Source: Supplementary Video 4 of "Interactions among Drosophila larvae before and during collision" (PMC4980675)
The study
The authors film freely crawling third-instar (wandering stage) Drosophila larvae on agar and test how they behave towards other larvae, living or dead, and towards artificial objects, before, during and after physical contact. Two-colour imaging keeps the outlines of two touching animals separable.

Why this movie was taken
It is the example of contact between two living D. melanogaster larvae, one expressing GFP and one not. In these experiments, GFP animals carry da-Gal4, UAS-CD8GFP (GFP in all tissues) and the others are white1118. Red is scattered infrared light, which shows every animal touching the agar; green is GFP fluorescence, excited by LEDs with a dominant wavelength of 470 nm. The GFP larva therefore appears green-yellow with a red rim, the other red only. Single merged view, recorded at 10 frames per second, about 100 pixels per larval length. The printed counter is in frames (0 to 74, about 7.4 s); some images in the file are repeats.

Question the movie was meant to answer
How do the movement and body posture of each larva change, if at all, before, during and after contact?

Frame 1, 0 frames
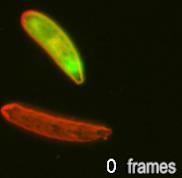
Two wandering third-instar larvae share an agar surface. Each is a soft, fluid-filled tube whose segmental body-wall muscles act against internal pressure. From other work, larvae crawl forward by peristaltic waves that run from tail to head, about one per second, and steer by contracting one side of the anterior segments to cast the head. The head carries most of the olfactory and taste organs, while touch-sensitive chordotonal and multidendritic neurons tile the body wall, so a collision could be sensed by the toucher's head and by the touched animal's flank. The experiment asks whether either larva changes its course or posture before, during or after such contact.

For now the animals are apart. The GFP larva points its tapered end toward the other's flank, less than half a body length away. That end is probably the head, because the intense CD8GFP patch just behind it fits the salivary glands, which lie anteriorly and often express Gal4 drivers strongly. Its body curves gently, and it is shorter and plumper than its neighbour, perhaps in a contracted phase of the crawl cycle, though size could differ too. The non-GFP larva lies extended and only slightly bowed; its movement will have to show which end leads. A single frame cannot show whether either has detected the other.

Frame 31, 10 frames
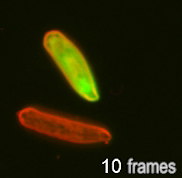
Both larvae are crawling before contact, probably through peristalsis of the segmental muscles. The GFP larva advances about a quarter of its length in one second, tapered end first, which confirms that end as its head. Its rear draws up while the head stays nearly still, then the narrow head thrusts out around frames 5 to 8 as the rear catches up again. By frame 10 the head has blunted. Repeated shortening and extension fits roughly one crawl cycle, with the tail pushing forward before the head extends.

At frame 6 the head tip briefly bends sideways, probably a small cast that samples the substrate, with little change in course.

The non-GFP larva stays put until about frame 5, then pulls its far end in and shortens by roughly 15%, while the end nearer the GFP larva's head holds its place. That end is probably its head, if this is the start of a forward wave. A clear gap remains, so touch cannot explain this contraction; ordinary crawling is the simplest reading.

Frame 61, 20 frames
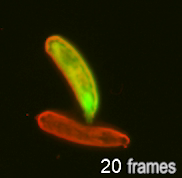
The GFP larva turns its head into the other's flank and then stalls, while the non-GFP larva crawls on. By frame 13, with a gap still present, the GFP larva has curved its front half about 30° and pointed its head at the neighbour's body, just ahead of the middle, probably through one-sided contraction of its anterior segments. Touch cannot have started this turn, and the larva already had a milder bow to the same side at frame 0. From about frame 16 the narrow head tip reaches the flank, or nearly so, and stays there while the trunk and tail hardly move. The tip has lost its infrared rim, so the head is probably lifted off the agar and may be probing the flank, although the exact moment of touch is uncertain.

The non-GFP larva extends its front end by about a sixth of a body length up to frame 16, then draws its tail in by frame 20, confirming the front end as its head. This repeats its earlier stride, so touch need not have triggered it. Its flank dips beside the GFP head, but the body bowed the same way when its tail drew in at frame 7, well before contact, so peristalsis and its own bending explain the dip better than indentation.

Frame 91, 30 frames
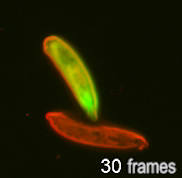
The two larvae now differ clearly: the non-GFP larva keeps crawling on course, while the GFP larva has stopped at its flank. After drawing in its tail by frame 20, the non-GFP larva thrusts its head forward by about a sixth of a body length, mostly between frames 22 and 25. It then holds, and the tail narrows and starts to pull in between frames 28 and 30. That repeats its stride before contact, about 1.2 s per cycle, so the head at its flank has so far caused no obvious pause, recoil or turn. Whether its flank neurons sensed the head cannot be told. Its advance carries the GFP head's position along its flank from ahead of mid-body to about the middle.

The GFP larva skips at least one expected stride. Its trunk and tail stay almost still, and its front half straightens as the head tip drifts toward the neighbour's leading end. The drift comes mostly at frames 24 to 27, with the neighbour's head thrust, so drag from the passing flank is plausible; relaxation of the earlier one-sided contraction or a slow probing sweep would also fit. A narrow gap seems to open from about frame 24, and infrared rim returns along one side of the tip from about frame 26, so the head may be settling back onto the agar.

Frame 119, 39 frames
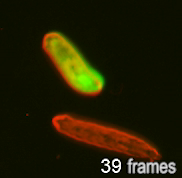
The GFP larva ends its stall by abruptly withdrawing its head, while the non-GFP larva steers slightly away from the side where that head was. As the non-GFP larva draws in its tail by frame 33, its flank swells back toward the GFP head and the gap narrows, perhaps renewing contact. When it then extends its head from frame 34 to about 39, its front end swings about 10–12° away from the GFP larva's side, and the head tip moves almost as far sideways as forward. This starts while the GFP head is still beside the flank. The touched larva probably contracts the opposite side of its anterior segments. The swing could be a mild response to touch or ordinary steering; its timing alone cannot decide. The flank dip disappears with this change of posture, before the GFP head leaves, which favours the larva's own bending over indentation.

The GFP head begins to pull back at frame 37 and is well clear by 39. Its front half becomes short and blunt while the tail shifts only slightly rearward, cutting body length by about a fifth. Longitudinal muscles in the anterior segments probably contract together, more strongly on one side. In other work, gentle touch to the front makes larvae withdraw, hesitate, swing the head and reorient, and this needs chordotonal and class IV neurons (PMC3514245). Here withdrawal comes about two seconds after first apparent contact but only about 0.4 s after the gap narrows again, so a response to either, or a spontaneous turn, remains possible.

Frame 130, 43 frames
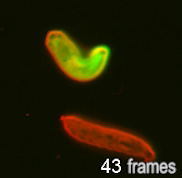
The GFP larva turns its withdrawal into a sharp turn away from its neighbour. By frame 41, within about 0.2 s, its front third folds back to the same side it had begun bending toward, and by frames 42–43 the head points at about a right angle to the trunk axis. The tail barely shifts, probably anchoring the body while longitudinal muscles on the inner side of the anterior segments contract and those on the outer side lengthen. The salivary-gland patch stretches along the bend. The head tip narrows at frames 41–42, then blunts, perhaps as it probes or settles on the agar.

Pause, retraction and turning away now look more like avoidance following head contact, although larvae also make large spontaneous head casts. In companion recordings from the same study, larvae whose heads met an artificial or a dead larva also lingered for two to three seconds, retracted and bent sharply away, so this sequence does not require a living, moving partner. The bend resembles the start of nociceptive rolling, but no roll is visible.

The non-GFP larva holds until about frame 41, then narrows its tail and draws it in, starting its next stride along its slightly deflected heading.

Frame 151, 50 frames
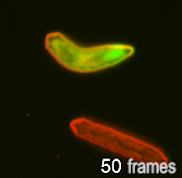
The GFP larva partly undoes its sharp bend and reaches out along a new heading, but it has not resumed crawling. Its head swings back and extends quickly up to about frame 46, then more slowly, leaving the front about 60° off the anchored rear instead of about a right angle. The tail stays in place, so the rear probably remains anchored while inner-side longitudinal muscles relax and internal pressure lengthens the anterior segments. The salivary-gland patch moves forward with them. This fits an overshooting head cast that settles into a smaller turn, and makes nociceptive rolling less likely. The head tip alternately narrows and blunts, perhaps while probing the agar. The new heading no longer points at the neighbour, consistent with avoidance but not proof of it.

The non-GFP larva finishes drawing in its tail by frame 45, then pushes its head forward mainly after frame 48. Its front still points at least 10° farther from the GFP larva's side than it did during most of the contact, so the deflection outlasts the encounter, and its strides continue with little change in rhythm.

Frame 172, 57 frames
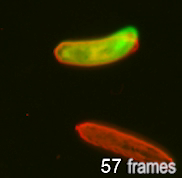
The GFP larva resumes crawling along its new heading, then casts its head again to the same side, farther from its neighbour. Its head narrows and reaches forward slightly until frame 52. The tail, which had anchored the turn, swings and draws in, mostly between frames 52 and 54, while the head holds its place. By frame 56 the trunk has aligned with the front half, leaving the body nearly straight and slightly shorter. This tail-first sequence fits a peristaltic wave starting at the rear, as reported for larvae completing turns of less than a right angle (PMC3156121). It comes about 3.6 s after the head reached the flank, while the neighbour took about three strides.

By frame 57 the head bends sharply instead of thrusting ahead, probably through renewed one-sided anterior contraction. The GFP head and its infrared rim no longer coincide, probably because it moved between the two exposures, though lifting is possible. The second cast increases the turn away, but cannot separate lasting avoidance from spontaneous exploration.

The non-GFP larva completes its head extension by about frame 53, then narrows and draws in its tail at frames 56–57, about 1.3 s after the previous draw-in, still on its deflected heading.

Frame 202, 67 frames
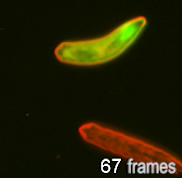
The GFP larva repeats its cast-and-settle manoeuvre, bending farther from its neighbour and then adopting a milder heading. The head swings to roughly 60° off the trunk by frames 60–62, narrowing and reaching out, then sweeps back and lengthens to about 35–40° by frame 67. The tail stays fixed, so the rear probably anchors the body while one-sided anterior contraction relaxes and internal pressure extends the front. No new peristaltic stride is visible yet. The infrared rim follows the head by frame 58, favouring rapid movement over lifting at frame 57. Repeated casts to one side fit continued avoidance, but also spontaneous reorientation.

The non-GFP larva takes a short stride. It draws its tail in by little more than half its usual step, finishing about frame 62, then thrusts its head forward, passing out of view by frame 67 on the same deflected heading. Its recent head extensions end about 1.4 s apart, against 1.1–1.2 s earlier, so it is crawling somewhat more slowly, though one animal cannot show whether contact caused this.

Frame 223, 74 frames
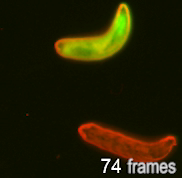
Both larvae now make head casts, and the non-GFP larva makes its first large turn. Having steered slightly away from the touched side earlier, it pulls its head back from frame 68 and bends it toward that side. The bend deepens through frame 72, then the front lengthens by frame 74, leaving it about 50° off the trunk. The tail holds its place, so one-sided anterior contraction over an anchored rear probably drives the turn. It comes about 3 s after the GFP head withdrew and points toward the neighbour's side, so ordinary exploration or an unseen cue ahead explains it better than avoidance.

The GFP larva blunts and retracts its head over frames 68–69, swings it quickly to nearly a right angle by frame 70, then slowly extends it. This third cast away from the neighbour again precedes any visible stride. The near-simultaneous starts could be chance or a shared disturbance. Overall, the toucher stopped and repeatedly turned away, while the touched larva kept striding and showed only a mild, lasting deflection that began before the toucher withdrew.

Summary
Larvae crawl by tail-to-head muscle waves acting against internal fluid pressure, and steer by contracting one side of the anterior segments. At frames 0–10 (0–1 s), both larvae crawled separately. By frame 13 the GFP larva had curved its head toward its neighbour's flank, reaching or nearly reaching it around frame 16. It then stopped advancing while its head lingered there, with a narrow gap seeming to open from about frame 24 and narrowing again near 33. At frames 37–39 it shortened its front, and by frame 43 it had bent about a right angle away over an anchored tail. The bend relaxed to about 60° by frame 50, and the tail drew in at frames 52–54. Two more casts to the same side followed, around frames 57–62 and 69–70. The non-GFP larva kept striding every 1.2 s or so. At frames 34–37, with the GFP head still at its flank, its front swung about 10–12° away and kept that heading. Its last stride was slower and shorter, and from frame 68 to 74 it cast its head back toward the touched side.

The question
The movie answers this partly. The GFP larva's movement and posture clearly changed. It turned toward the neighbour before contact (frames 10–13), stopped with its head at the flank (16–36), then withdrew and turned away (37–43), with further casts through frame 74. The touched larva changed much less: it did not pause or recoil, but steered mildly away late in the encounter and held that course. Its flank dip matched its own posture, and its large cast came about 3 s after the GFP head left. Cause is not proved: contact timing is uncertain, and larvae also cast and steer spontaneously. Companion movies show the same stall, retraction and sharp turn by larvae meeting an artificial and a dead larva, which supports head contact as the trigger and argues against a need for a living partner. One encounter also confounds touching with genotype and individual differences.

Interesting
1. The GFP larva lingered about two seconds before withdrawing, and larvae in the companion movies lingered two to three seconds at inert targets. Larvae touched gently on the front with a filament withdraw quickly (PMC3514245), so it may have been sampling its neighbour by taste or touch. The lingering is clear, its purpose is not. Time contact with side-view imaging over many trials with living, washed dead and inert targets, then silence chordotonal, class IV or gustatory neurons.

2. The touched larva's deflection began while the GFP head was still beside it, after two strides of contact or near-contact without a turn. It could be a weak flank-touch response or ordinary steering. I have low to moderate confidence in a response. Compare heading changes in larvae touched on the left, right or not at all, and with flank chordotonal neurons silenced.

3. The GFP larva's three casts went to the same side, which could prevent re-collision or reflect an individual turning preference. Both larvae also began casts around frame 68, when well apart, perhaps by chance or through a shared disturbance. Blue excitation light is a weaker explanation than it seems, because wandering larvae are nearly photoneutral (PMC2711092), although class IV neurons respond to blue light (PMC7605633). Test with infrared-only imaging and solitary controls.

